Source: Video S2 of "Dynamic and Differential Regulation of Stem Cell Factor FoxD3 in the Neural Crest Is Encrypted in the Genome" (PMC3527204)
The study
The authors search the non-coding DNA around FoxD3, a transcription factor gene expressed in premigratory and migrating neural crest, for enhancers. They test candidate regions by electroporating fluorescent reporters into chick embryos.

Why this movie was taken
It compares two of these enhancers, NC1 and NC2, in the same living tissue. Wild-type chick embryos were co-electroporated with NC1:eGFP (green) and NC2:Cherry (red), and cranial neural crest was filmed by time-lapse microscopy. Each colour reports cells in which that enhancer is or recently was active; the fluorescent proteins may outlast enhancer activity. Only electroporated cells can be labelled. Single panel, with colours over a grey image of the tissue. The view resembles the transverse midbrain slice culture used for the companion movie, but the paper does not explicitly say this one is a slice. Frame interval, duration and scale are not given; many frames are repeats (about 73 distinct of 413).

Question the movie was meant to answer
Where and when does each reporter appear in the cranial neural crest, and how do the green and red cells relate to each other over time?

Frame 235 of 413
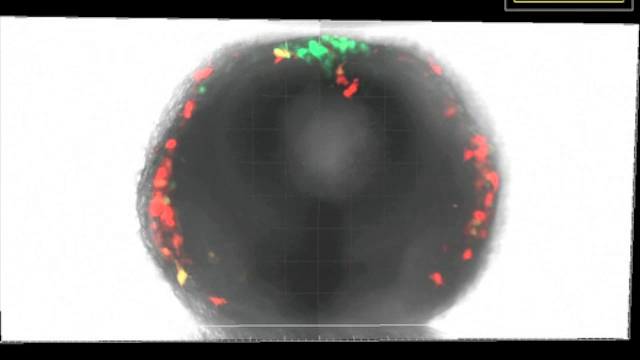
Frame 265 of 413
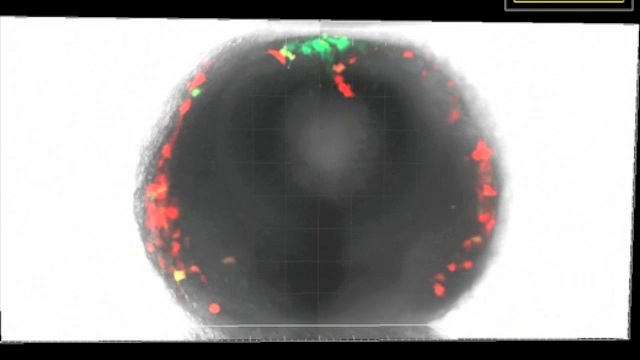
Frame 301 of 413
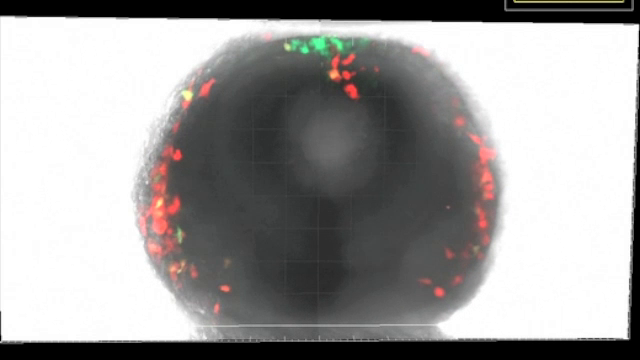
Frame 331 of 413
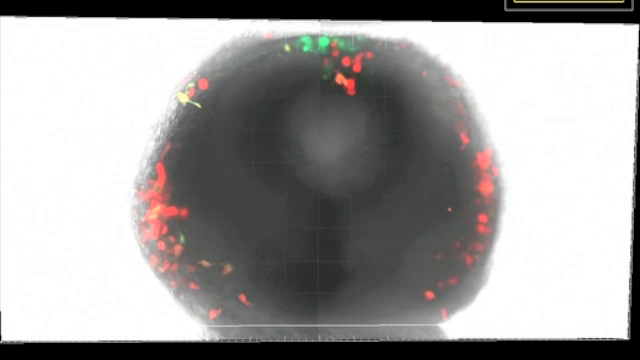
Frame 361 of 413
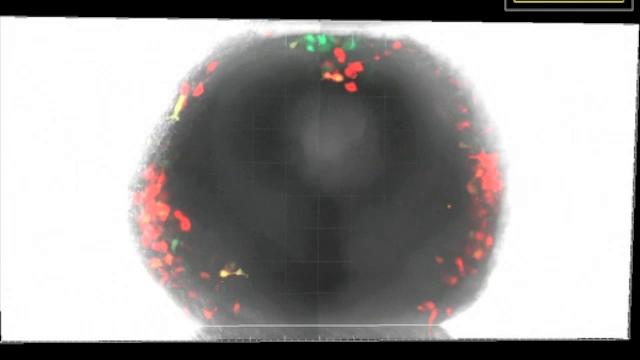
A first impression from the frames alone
One migrating cell shows NC1:eGFP first, then NC2:Cherry, then becomes highly protrusive. Seen: a weak eGFP-only cell appears on the inner side of the followers by 234 and brightens to about 257. It shifts to a mixed signal over 257-301, then extends and withdraws long processes carrying both signals over 327-361. It has no visible track from the midline cluster. Inference: both enhancers may come on, in order, in a cell already on the migratory route, rather than NC1 being only a mark inherited from the dorsal midline. Late Cherry maturation, entry into focus during the eGFP rise, and a touching NC2:Cherry neighbour are alternatives.

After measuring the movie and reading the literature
One migrating cell turns green before red
In a living slice of chick midbrain, one neural crest cell on the flank shows one FoxD3 switch alone, gains signal from a second switch about an hour or more later while keeping the first, and then extends long arms; it is one cell, and where and when its first switch came on is not settled.

What cannot be tested comes first: there is no z-stack, swapped-colour control, short-lived reporter or second embryo. The result concerns the order of two reporter signals in one cell, not proven enhancer onset.

Cranial neural crest cells leave the top of the neural tube and stream down the flanks. In this slice most NC1 (green) cells stay at the top and most NC2 (red) cells migrate. One cell, 1 of 24 flank tracks, changes from green-only to mixed.

The colour order is real. The cell is blurred and green at frame 229, compact and green-only at 235-247, then gains red to a steady mixture by 289. Green saturates early, so I compared pixels of equal unsaturated green: red is absent early and strong late. As the cell dims at 379 it is fainter than at 235 but keeps its mixed colour, so display floor or shared focus cannot explain the missing early red. Bright midline green pixels mostly lack red. Processes at 331 carry both signals, although a neighbour contaminates 253-265.

The origin is weaker. The first reader saw no track. A faint green spot follows the inner edge of the leading NC2 cell from about 193, in two separate encodings. It is weak at 187 and 211-217, 6 of 80 control edges match it, and it does not reach the midline. I slightly favour a cell already NC1-positive that came into view and then added NC2. NC1 first appearing on the flank remains possible.

A second result affects the whole movie. Videos S1 and S2 are the same recording; cells register through both. Figure 3A-D and 3E-H show the same slice, and a nearly identical arrangement is labelled 8 h in C and 12 h in H. Methods describe that experiment as NC1-Citrine, NC2-Cerulean and Sox10E-Cherry. 'NC2:Cherry' is thus probably recoloured Cerulean. This weakens the slow-Cherry rival, adds depth-dependent loss of cyan as a rival, and leaves no independent repeat. This cell shows no visible Sox10E colour, but its level could not be measured.

The paper reports rare double-positive cells, suggests perdurance and proposes an NC1-to-NC2 switch, without a single-cell order. Seven searches found none. What is new is one followed example on the flank. The link to protrusion is a coincidence in one cell.

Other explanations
1) Both enhancers switch on de novo on the flank, NC1 then NC2 (20%). For: green brightens strongly at 223-247 and no track reaches the midline; the paper claims de novo NC1 in migrating crest. Against: faint green from about 193; blurred-to-sharp appearance fits entry into view.
2) Both reporters already present; cell came into focus (about 10%). Against: matched-green test and ratio held at 1.6 while dimming. Residual: if NC2 was Cerulean, deeper tissue may dim it more than Citrine; not testable without z.
3) Red belongs to a touching neighbour (about 5%). For: real overlap at 253-265 and 295-319. Against: processes at 331 carry both colours; body uniform in both encodings.
4) Slow Cherry maturation (about 5%). S1 and S2 are one recording and Methods for the triple experiment list NC1-Citrine, NC2-Cerulean, Sox10E-Cherry, so 'Cherry' is probably recoloured Cerulean (inference, about 85%). Protein maturation difference is still not excluded.
5) Bleed-through of saturated green. Against: bright midline green pixels have R-B median -50, and red is not a fixed function of green.
6) NC2 onset causes the protrusions. Not supported: a time coincidence in one cell; NC2-only neighbours also protrude (frame 241).

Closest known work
Nearest opened: PMC3527204 (the source). Same recording; proposes an NC1-to-NC2 switch, de novo NC1 in migrating crest and perdurance in double-positive cells. Left as new: the order of the two reporters in one followed cell, its occurrence on the flank, and no visible Sox10E colour in it, whereas the paper describes migrating NC1 cells as Sox10E-positive first. PMC6286384 (opened, keyword passages only): FoxD3's stage-dependent chromatin role in zebrafish; no NC1/NC2 reporter order in the passages. PMC5705662 (opened, no match for NC1/NC2): fixed chick dorsal tube heterogeneity. PMC5728719, PMC9963983 (not opened; search abstracts only): single-cell and chromatin states. Seven searches returned no paper with this order; they cover only open titles and abstracts.

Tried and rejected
Independent repeat in Video S1: same recording. Red/green ratio alone: rejected because of clipping; replaced by matched-green pixels and the dimming control. Trail to the midline exit at companion frame 24: not accepted, encodings disagree at 25-32. Trail control: 6 of 80 other NC2 edges match or exceed it, the highest near (373,141), (190,221), where nearby green cells may contribute, so I lowered the inherited-NC1 probability. Sox10E level in this cell: core minus ring R ranges from -31 to +21, so weak Sox10E is not excluded. General green-to-mixed behaviour: 0 of the other 23 flank tracks. A second yellow cell at the midline edge: colour order unresolved among touching neighbours. Minutes per frame: figure labels conflict.

